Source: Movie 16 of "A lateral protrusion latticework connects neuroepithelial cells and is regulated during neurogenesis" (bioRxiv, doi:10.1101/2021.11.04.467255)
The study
The authors transfect a mosaic of neuroepithelial cells in the chick embryo neural tube by electroporation, then film the apical ends of the cells (apical endfeet) face-on in living spinal cord explants at about stage HH17-18. They examine the shape, dynamics and cytoskeleton of the endfeet and their protrusions.

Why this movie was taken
It is part of the description of cytoskeletal proteins in the endfeet, imaged at the level of the adherens junctions. Cells mis-express mNeonGreen-VASP (green; VASP is a protein involved in actin filament elongation) and F-tractin-mKate2 (magenta; labels the actin cytoskeleton). No drug or mutant is used. Expression is mosaic, so unlabelled cells may lie between labelled ones. Three panels show the same field: left VASP, middle F-tractin, right merge. Frames are maximum intensity projections of deconvolved image stacks, 10 s apart, for 10 min (printed clock 00:00 to 10:00, min:s). No scale bar is visible in the frames supplied.

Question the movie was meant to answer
Where is VASP found in the apical endfeet, how does this relate to F-actin, and does either distribution change over time?

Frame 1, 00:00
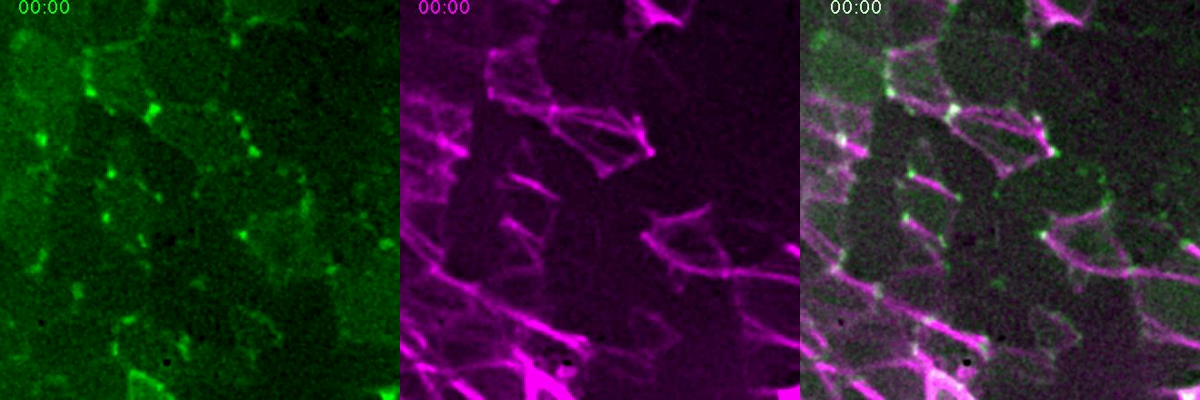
The chick neural tube is a pseudostratified neuroepithelium whose elongated cells each end at the lumen in a small polygonal endfoot. From other work, cadherin-based adherens junctions bind neighbouring endfeet together and anchor a contractile actomyosin belt, and the vertices where three or more cells meet carry concentrated tension. VASP, a tetramer, binds growing actin barbed ends, shields them from capping and speeds elongation; in cultured epithelial and endothelial cells it joins punctate adherens junctions that are under tension and leaves when contraction is blocked (PMC4661603). This experiment asks where VASP sits relative to that actin, and whether either rearranges over ten minutes.

At the start, the two proteins are distributed differently. F-actin, reported by F-tractin, runs as cables along endfoot borders, unevenly, with some edges of a cell strong and others faint. VASP is diffuse in the cytoplasm, weak along borders, and concentrated in puncta mostly at vertices. In one small endfoot, two straight actin bundles form opposite sides, each with VASP at both ends, stronger at one. A much weaker actin border, roughly a fifth as strong, joins them along one flank, so they are probably the thick sides of an uneven junctional belt. The lower bundle forks, with a second strand diverging to a neighbouring corner and weaker VASP spots beside it and at that corner. Barbed ends may be concentrated at these corners, but their polarity cannot be seen. Some cells show VASP but almost no F-tractin, so missing actin signal reflects mosaic expression rather than missing actin. A single frame cannot show whether VASP is elongating filaments or reinforcing a loaded anchor.

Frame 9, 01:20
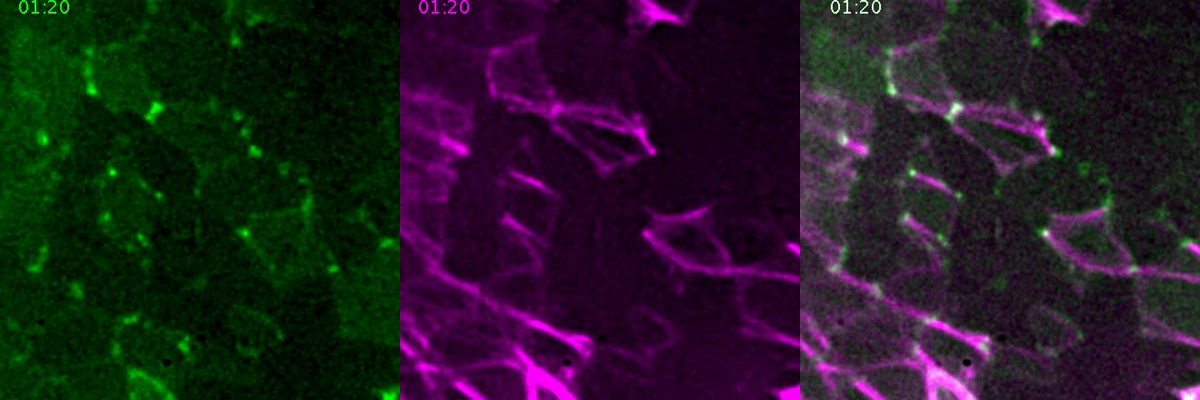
The endfeet hold their junctional architecture nearly steady over these 80 seconds. VASP puncta stay at the same vertices, and the two straight bundles in the small endfoot keep their length, spacing and VASP-marked ends. This persistence argues against VASP riding on freely elongating filament tips, which should have moved or lengthened the bundles. It fits VASP held at a fixed anchor where actin cables meet the junction. Slow growth balanced by disassembly or myosin-driven shortening would look the same, because F-tractin reports the amount of filament, not its turnover. In focal adhesions of cultured cells most VASP is mobile or only transiently bound, and about an eighth stays for over half an hour (PMC6639384), so a stable punctum is probably a stable binding site rather than a fixed set of molecules.

In the elongated endfoot, the two upper actin cables keep their spacing, and a small spot containing both F-actin and VASP stands just outside the vertex where they converge. In the endfoot with a strong F-actin arc, VASP outlines the border a little more clearly, though this is close to the noise.

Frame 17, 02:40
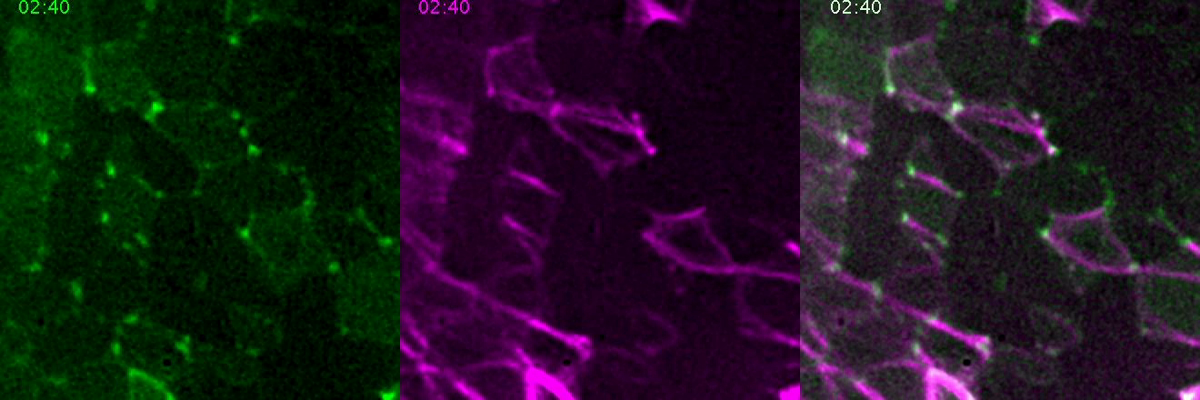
The endfeet keep the same contacts and vertices, and most VASP puncta stay put. This extends the evidence for lasting VASP binding sites at cable anchors to 160 seconds. In the small endfoot the two actin bundles neither lengthen nor draw together, and VASP remains at both ends of each, though more strongly at one end. That asymmetry could mean that the two anchors differ in load or filament number, but overlap with VASP from a neighbouring cell could also produce it.

The two upper cables of the elongated endfoot may be starting to draw together. Their spacing is slightly narrower than at the start, by about a tenth, which is small enough that more time is needed to call it a trend. VASP also traces the side borders of this endfoot and its round neighbour somewhat more clearly, without a matching rise in F-tractin. VASP may therefore bind junctions at low levels between vertices, but slight refocusing or noise could explain the change. F-tractin and diffuse cytoplasmic VASP both fade across many cells, which bleaching could explain, so neither fading is evidence of local loss.

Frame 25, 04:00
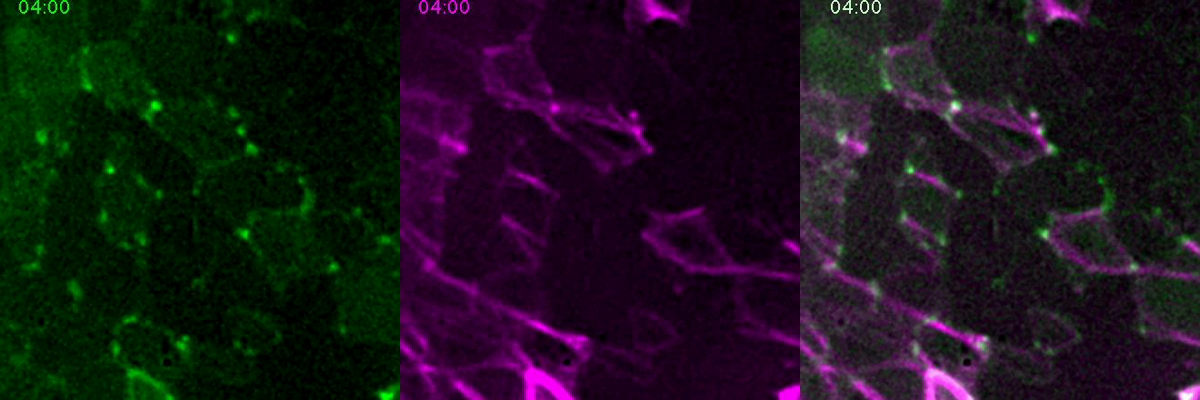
Most endfeet remain mechanically settled, and VASP keeps its place at the cable anchors for a fourth minute. In the small endfoot, both actin bundles hold their span and tilt. The lower bundle's F-tractin becomes fainter and thinner, falling more than the upper bundle's, while VASP stays at its ends, so VASP at an anchor does not simply scale with the amount of actin in the cable. Mild unbundling could explain this, but so could bleaching or a small focus shift. The lower bundle's fork persists, with weak VASP spots at its strand.

The elongated endfoot's two upper cables are now closer together by about a fifth and partly merge into a band. Actomyosin sliding or cross-linking could zip them together, though blurring of the upper cable makes the extent uncertain. In the uppermost endfoot, the strong VASP punctum at the outer corner loses about a third of its intensity, and F-tractin there weakens and blurs with it. Loss from both channels at once, with a neighbouring punctum fading too, points to that region leaving focus rather than VASP leaving the junction.

Along the long actin cable running past several endfeet, VASP sits at a few fixed spots, some where other borders join, rather than coating it evenly. This fits recruitment to junctional meeting points, probably because tension or barbed ends concentrate there, though neither is measured here.

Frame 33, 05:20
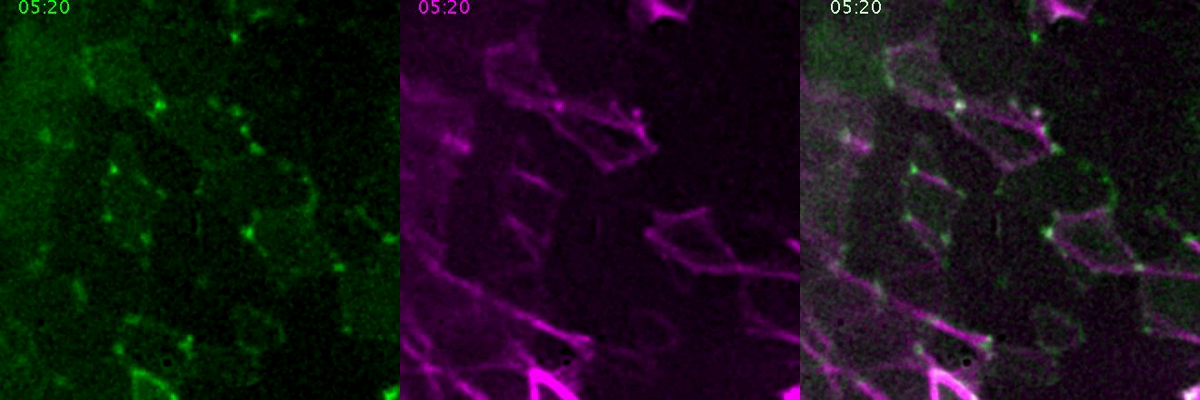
The endfeet again keep their contacts, and VASP stays at the same cable anchors past five minutes, but the anchors no longer behave alike. In the small endfoot, VASP at the far end of the upper bundle falls by about a third over this interval, while VASP at its other end falls only slightly. The bundle keeps its span, so it does not need a constant amount of VASP at both ends to stay attached. Local unbinding or a small tilt of that corner out of focus could each produce the drop. The lower bundle still forks, with VASP at the corner and at a weaker spot beside the diverging strand, as expected if one cable divides between neighbouring junction sites, or if two cells' cables overlap in projection.

The elongated endfoot's upper cables are now about a quarter closer than at the start. As the outer one moves inward, a short actin strand remains reaching to a weak VASP spot on the outer border, so VASP-bearing sites may hold filaments to the junction while the cable pulls away. In the endfoot with the strong F-actin arc, the curve straightens into two segments meeting at an angle. That would fit tension drawing the cable taut between attachments, although tension is not measured. VASP at the uppermost endfoot's outer corner continues to fade along with its actin.

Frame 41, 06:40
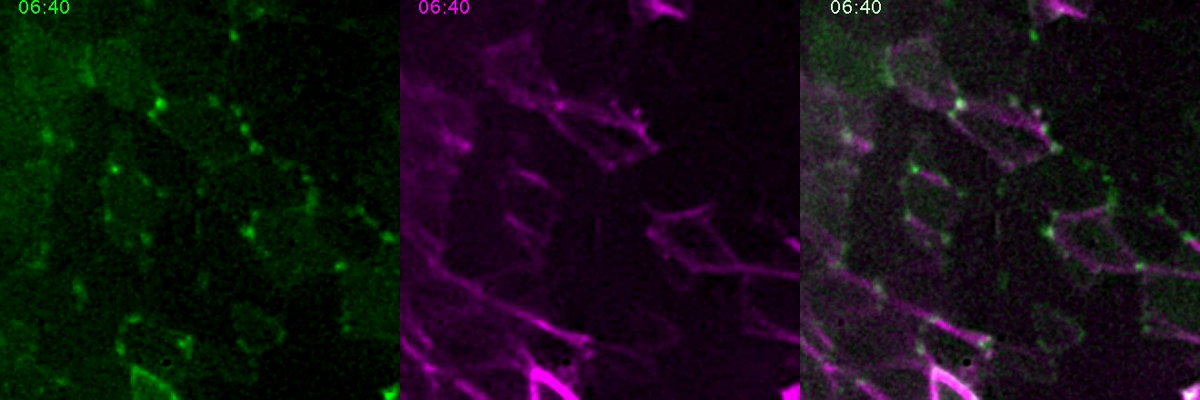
The endfeet keep their borders and vertices, and VASP stays at the same cable anchors for nearly seven minutes. In the small endfoot, both actin bundles still span the same corners. VASP at the far end of the upper bundle remains low, at roughly half its starting level, while the two ends of the lower bundle have become nearly equal. The amount of VASP at an anchor can therefore vary between corners of one cell without the cable letting go. The lower bundle's fork and the weaker VASP spot beside it persist, only fluctuating around a low level.

At the vertex joining the elongated endfoot to its upper neighbour, VASP often resolves into a strong punctum and a smaller companion, as it did at the start. Two abutting borders or cells may each hold their own VASP cluster there, but mosaic labelling cannot say which cell owns which. At this endfoot's other end, two actin spots with VASP now stand out beyond the gathered cables. They could be short spurs, or attachments left on the outer border as the cable draws inward. In the endfoot with the F-actin arc, faint F-actin outlines a small pointed extension beyond the cable, where only a spot and a spur were clear at the start. F-tractin is fainter across many cells by the end, more consistent with bleaching or focus than with local actin disassembly.

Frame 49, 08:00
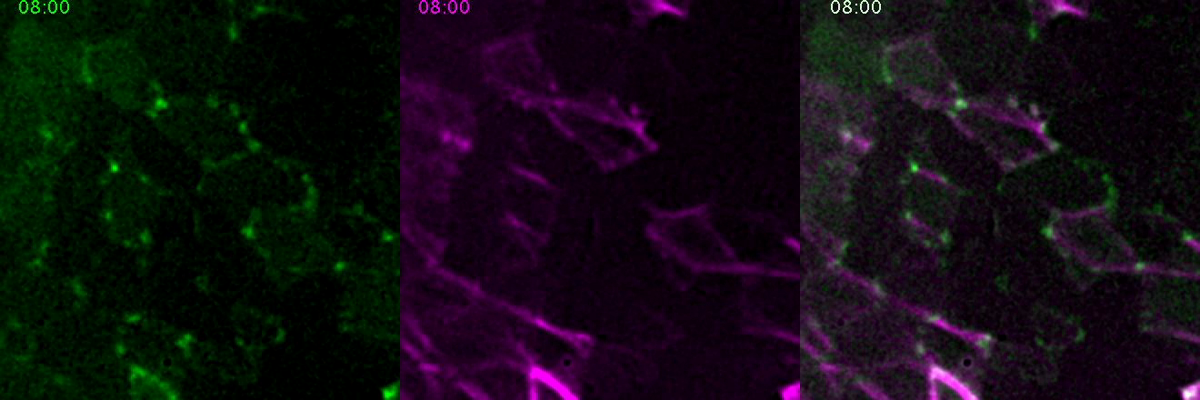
The endfeet keep their borders and vertices to eight minutes, and VASP stays at the cable anchors. In the small endfoot both actin bundles still span the same corners. VASP at the far end of the upper bundle weakens further, while the lower bundle's two ends stay nearly equal. Because neighbouring anchors in one cell change differently, general bleaching alone cannot explain the decline, though a tilt of one corner out of focus still could. The lower bundle remains forked and the weaker VASP spot beside it persists, which keeps alive the idea of a cable dividing between neighbouring anchors, although projection overlap remains possible.

VASP along the outer arc of the round endfoot beside the elongated one holds its place and does not measurably spread. That cell has little F-tractin, so its own actin cannot be judged. The vertex doublet persists, supporting separate VASP clusters on abutting borders. At the elongated endfoot's other end, VASP in the outermost actin spot begins to fall, while VASP beside the thick end of the gathered cables stays strong. VASP is therefore being retained better where the cables converge than in the spot outside them.

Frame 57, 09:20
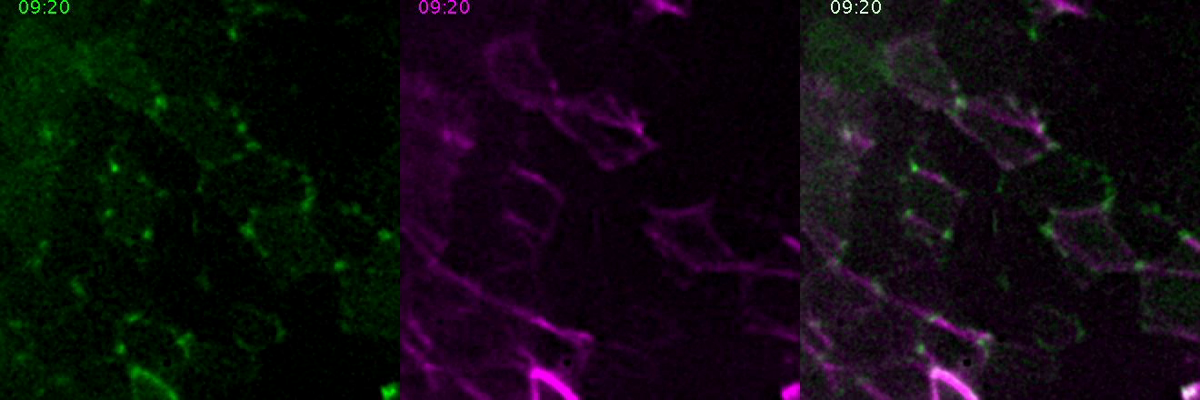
The actin spot outside the elongated endfoot's converging cables dims and now looks like a short stalk joined to the cables. Its F-tractin falls by about half from the level seen around seven minutes, and its VASP has also fallen, while VASP at the cables' thick end barely changes. A small spur may be losing filaments or shrinking back, or may be moving out of the imaged depth; the persistence of the punctum next to it argues against bleaching alone.

In the small endfoot, F-tractin follows the upper bundle around its corner into the side border that leads to the lower bundle, a continuous view of the uneven junctional belt. The side border has been faintly present throughout and is no brighter than at the start; it stands out because the thick bundles have dimmed more. VASP still favours the corners. From 09:00, VASP strengthens at the lower bundle's initially dimmer end, which becomes the stronger of the two although the bundle's F-tractin has fallen. VASP may have redistributed between anchors, but refocusing of that corner could contribute.

In the uppermost endfoot, VASP along the outer border remains weak although F-tractin still outlines the cell. VASP may have left that junction without total actin loss, but the blurred VASP haze around it makes defocus likely. Elsewhere, VASP puncta hold their vertices, extending the evidence for lasting sites beyond nine minutes.

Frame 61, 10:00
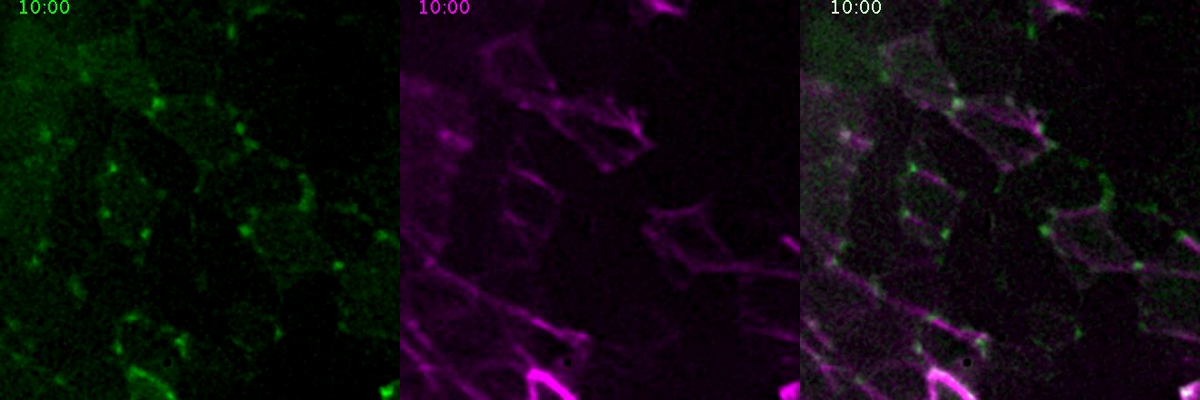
Over the last 40 seconds the endfeet keep their contacts, and VASP ends the movie at essentially the vertices where it began. In the small endfoot, F-tractin still marks the side border joining the two bundles, and the lower bundle is still forked. VASP remains strong at one end of the upper bundle, with a weak bead along it and at its far end, and stays stronger at the lower bundle's initially dimmer end. The sites have therefore lasted while their relative VASP content changed.

In the uppermost endfoot, a weak VASP spot is a little clearer at an outer corner as F-tractin outlines the cell more crisply by 10:00. This favours defocus over real VASP loss for its earlier fading, but VASP remains far below its starting level there. The round endfoot still carries VASP along its outer arc.

Over ten minutes, then, VASP persists at junctional vertices while F-actin extends along the borders. VASP probably supports filament ends or loaded junctions there, but the movie measures neither elongation, tension nor molecular exchange.

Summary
Neuroepithelial endfeet are held together at adherens junctions, and cortical actin runs along their borders. From other work, this belt is contractile and loads the vertices where cells meet. At 00:00, F-tractin marked uneven cables along borders, while VASP was diffuse in the cytoplasm, weak along borders and concentrated in puncta, mostly at vertices.

Over ten minutes the labelled endfeet kept their neighbours, with only small changes in outline, and most VASP puncta stayed at the same corners. Their relative strength changed. In the small endfoot, VASP at the far end of the upper bundle fell to less than half, mostly after 04:00, while the lower bundle's dimmer end became its stronger one from 09:00. Both bundles kept their spans, and the weak side border and the lower bundle's fork were present throughout. In the elongated endfoot, two upper actin cables drew about a third closer, and an outlying actin-VASP spot dimmed after about 08:00. F-tractin and diffuse VASP both faded in most cells, consistent with bleaching, but unequal changes at neighbouring anchors need another cause, such as local binding changes or tilt out of focus. VASP therefore probably occupies lasting sites where actin meets junctions, although molecular exchange, elongation and tension were not measured.

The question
The movie answers the location question fairly clearly and the dynamics question partly. VASP concentrates in puncta at vertices, with weaker VASP along some borders and in the cytoplasm. F-actin overlaps it at many corners but extends along whole borders, so VASP marks only part of the actin network (00:00, 02:40, 05:20). The round endfoot lacks clear F-tractin, so its VASP cannot be compared with its own actin.

Neither distribution was reorganised across the tissue: the main puncta and cables persist at 08:00 and 10:00. Within that stable layout, some cables gathered or straightened and VASP shifted between anchors. The strong loss of VASP at the uppermost endfoot's outer corner, mainly from 02:50 to 05:00, came with weaker, blurred actin and is probably partly focus. Ten-second intervals would miss faster dynamics, and mis-expressed VASP may not exactly match the endogenous protein.

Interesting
1. The small endfoot has an uneven actin belt, with two strong sides about five times brighter than the side joining them at the start. This could reflect directional tension. I am fairly confident of the unevenness, but its mechanical meaning is a guess. Laser cuts on strong and weak sides, with phospho-myosin staining, would test it.

2. The elongated endfoot bears small actin spots or spurs with VASP at one end. One is present from 00:00; another becomes distinct by about 05:40 as the upper cables gather inward. They could be short protrusions with VASP at growing barbed ends, or strands still attached to the border. Confidence in their presence is moderate, but in their nature low. Faster imaging of the unprojected stacks, with membrane and barbed-end labels, would distinguish these.

3. VASP lines part of the round endfoot's border as an arc or chain of spots and keeps its strength there while many other puncta fade (05:20, 10:00), so it is not confined to vertices. That border may carry more load, or a neighbour may supply the VASP. I am moderately sure of the pattern. Endogenous VASP and junction staining, single-cell labelling and myosin inhibition would test these.

